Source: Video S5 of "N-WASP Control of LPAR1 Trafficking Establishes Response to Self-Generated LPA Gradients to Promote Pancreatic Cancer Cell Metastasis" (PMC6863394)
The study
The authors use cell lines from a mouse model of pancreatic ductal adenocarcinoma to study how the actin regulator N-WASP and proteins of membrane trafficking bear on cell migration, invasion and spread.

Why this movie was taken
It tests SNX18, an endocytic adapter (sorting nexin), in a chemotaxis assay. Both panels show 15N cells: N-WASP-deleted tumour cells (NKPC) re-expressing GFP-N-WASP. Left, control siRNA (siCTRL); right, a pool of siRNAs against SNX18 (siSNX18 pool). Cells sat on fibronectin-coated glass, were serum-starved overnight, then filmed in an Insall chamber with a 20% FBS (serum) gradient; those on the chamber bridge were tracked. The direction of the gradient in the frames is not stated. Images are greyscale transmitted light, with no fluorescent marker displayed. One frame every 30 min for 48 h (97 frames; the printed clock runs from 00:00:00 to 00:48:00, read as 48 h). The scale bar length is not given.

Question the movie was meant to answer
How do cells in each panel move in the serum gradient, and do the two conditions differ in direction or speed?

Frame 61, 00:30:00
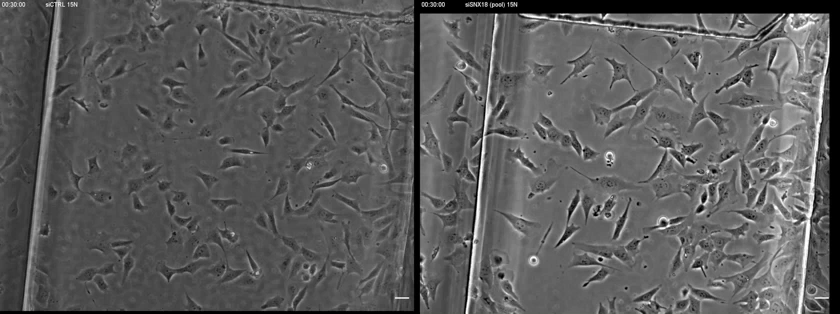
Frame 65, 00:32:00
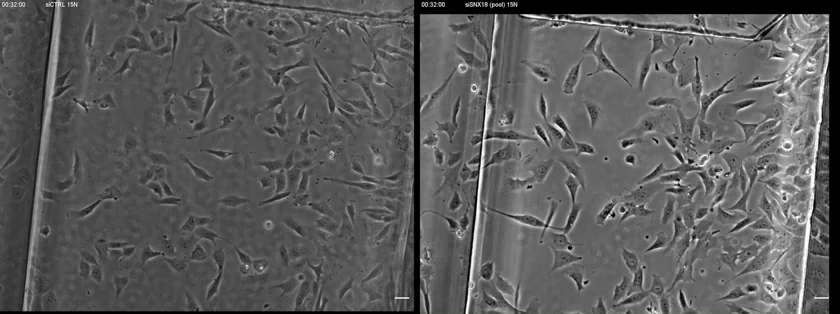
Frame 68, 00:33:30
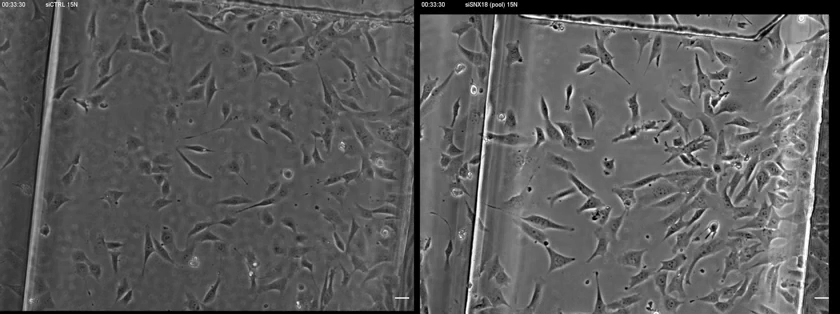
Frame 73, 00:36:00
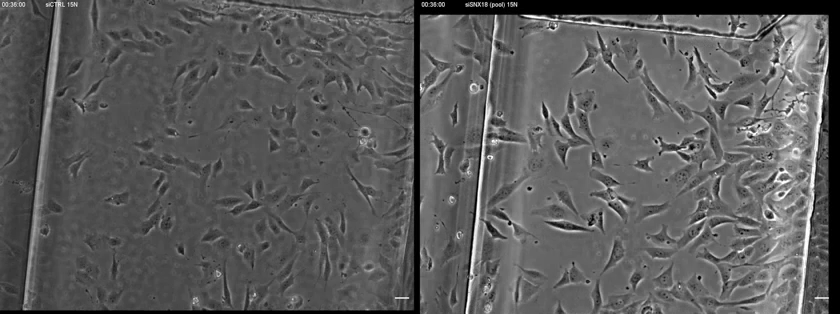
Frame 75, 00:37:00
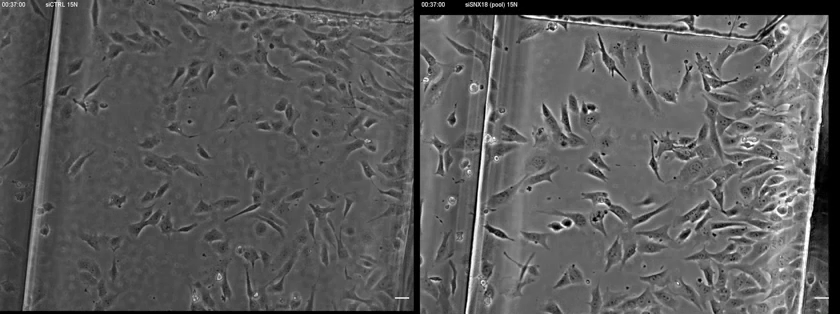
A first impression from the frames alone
Packed cells settle perpendicular to a physical edge, and their common axis turns over about 16 h while net drift fades. Seen: spindles near the edge share an oblique axis at 30:00-33:30, loosen around 34:00-36:00, then realign closer to perpendicular by 37:00, and the layer extends inward until 48:00. Known: dense spindle-shaped cells in other cultures align by contact, and beside a smooth wall they often lie parallel to it. Inference: perpendicular packing is therefore not the simplest contact-guidance outcome. It could reflect a residual or self-made attractant gradient across the edge, cells pulling across the edge, or compression by proliferation. Controls show only a looser oblique axis on their denser side.

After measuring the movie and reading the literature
Crowded tumour cells turn crosswise at bridge edge
In one of 22 chamber panels, crowded pancreatic tumour cells on the serum side turned over several hours from a slanted to a roughly crosswise alignment and kept it, but turns of this size occur in other panels, the cells closest to the edge stayed slanted, and the "edge" is a ledge that cells can straddle rather than a wall.

What cannot be tested comes first. There is one siSNX18 movie, with no uniform-serum, reversed-gradient or density-matched control and no polarity marker, so any cause is inference.

The first reader saw packed spindle cells turn from a slanted to a crosswise arrangement at the crowded edge of the chamber bridge. That is partly there. Cells 45-75 px from the line move from -39° to the edge normal at 30-33.5 h, to -15° at 36-40 h and +2° at 42-48 h. Segmented cell bodies give -32°, -13° and +7°. Further in, crosswise order is clear only at the end. Optical streaks run parallel to the line and would hide, not make, this order.

Two parts fail. Cells nearest the line stay roughly 25-35° oblique. The main band turns without first losing order; the loosening is a shallow dip nearest the line.

The wall premise also fails. Cells in an Insall chamber lie on an inverted coverslip above the bridge; they straddle the left line and lie on both sides of the right one. The normal to the line is, however, the serum axis in the paper's plots.

How special is it? Turns of this size are ordinary: 5 of 13 measurable panels show one, in either direction, including the control. Persistence is not: only this panel, 1 of 22, holds crosswise order in that band through both late windows, and none of 21 others does. That speaks against a merely wandering axis, but the panel was chosen because it looked ordered. Coverage does not predict crosswise order across the 22 panels. Drift toward serum fades in both conditions, mostly before the turn, and strong early drift comes without crosswise alignment, so a surviving gradient is badly timed though not excluded.

Near neighbours are more aligned than shuffled cells in 6 of 6 panel-windows of this movie, and increasingly so in siSNX18, though repeated cells inflate this. The best reading, at about even odds, is a small domain of neighbour-aligned cells that came to rest near the serum and density axis.

The source passages, Figs 2 and 4 and Fig S4 report tracks, direction, speed and knockdown, not cell axis. The nearest known effect, radial alignment of confined fibroblasts at a pattern edge (PMC8478414), involves a true adhesive border and repeats robustly. What is left as new is one panel's turn. Interest is low.

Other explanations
1. Residual serum/LPA gradient orients cells (about 0.25). For: the normal is the gradient axis, 20% FBS to the right; order persists in this panel; mmc3 15N DMSO leans the same way. Against: at 0-16 h, when drift is strongest, S is about 0 or negative; net late drift is away from serum; siSNX18 is the low-chemotaxis condition (Fig 4K); KI16425 panels are not devoid of order. Not excluded; no dye or uniform-serum control.

2. Crowding, proliferation or inflow down a density gradient (about 0.2). For: coverage 0.95 or more near this line, neighbour alignment rising with time (0.29 to 0.48), late motion away from the line (-0.47±0.17 px/frame). Against: across 22 panels coverage does not predict S (r = -0.16 to +0.31 over nine band-windows, mostly under 0.2); mmc4 15N siLPAR1 (coverage 0.70-0.75) is negative.

3. Contractile radial alignment at an adhesive boundary, as in PMC8478414 (about 0.03). Against: glass and cells continue past the line; the nearest band stays oblique.

4. Streak or halo artefact (about 0.02). Against: streaks are parallel; segmented bodies agree.

5. SNX18-specific effect: cannot be judged; one siSNX18 panel, unmatched density.

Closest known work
PMC8478414 (opened in part), nearest: rat embryonic fibroblasts on 344 µm circles align radially at the boundary over 48 h without oriented migration. Same: elongated cells become perpendicular to a border as motility falls. Differs: true adhesive boundary and robust across patterns, no serum gradient. Left as new: only a single-panel turn toward a gradient axis beside a non-adhesive landmark.
PMC4196730 (opened in part): melanoma cells migrate up serum gradients and make LPA gradients in this type of chamber; passages read report paths, not cell axes.
PMC3001854 (opened in part): chamber geometry.
PMC4794234 (abstract only): directed leading group, undirected followers in self-made gradients.
PMC11459176 (abstract only): simulated local nematic order in near-confluent monolayers.

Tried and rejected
Streaking as the source: rejected, parallel to the line. Stage drift or rotation: rejected. Single-frame coherence without intervals: replaced by tile bootstrap. "Settles perpendicular at the edge": rejected for the nearest 45 px. Absence from control: rejected, siCTRL reaches +0.30 near its line. Density alone: rejected, no correlation over 22 panels. Wall contact: rejected by geometry and straddling cells. My first view that the panel is no different from others was narrowed: the turn is ordinary, its persistence is not. Limits: siCTRL edge approximate and panel cropped close to it; other edges set by eye as vertical; no multiple-testing correction; neighbour statistic inflated by repeated cells.

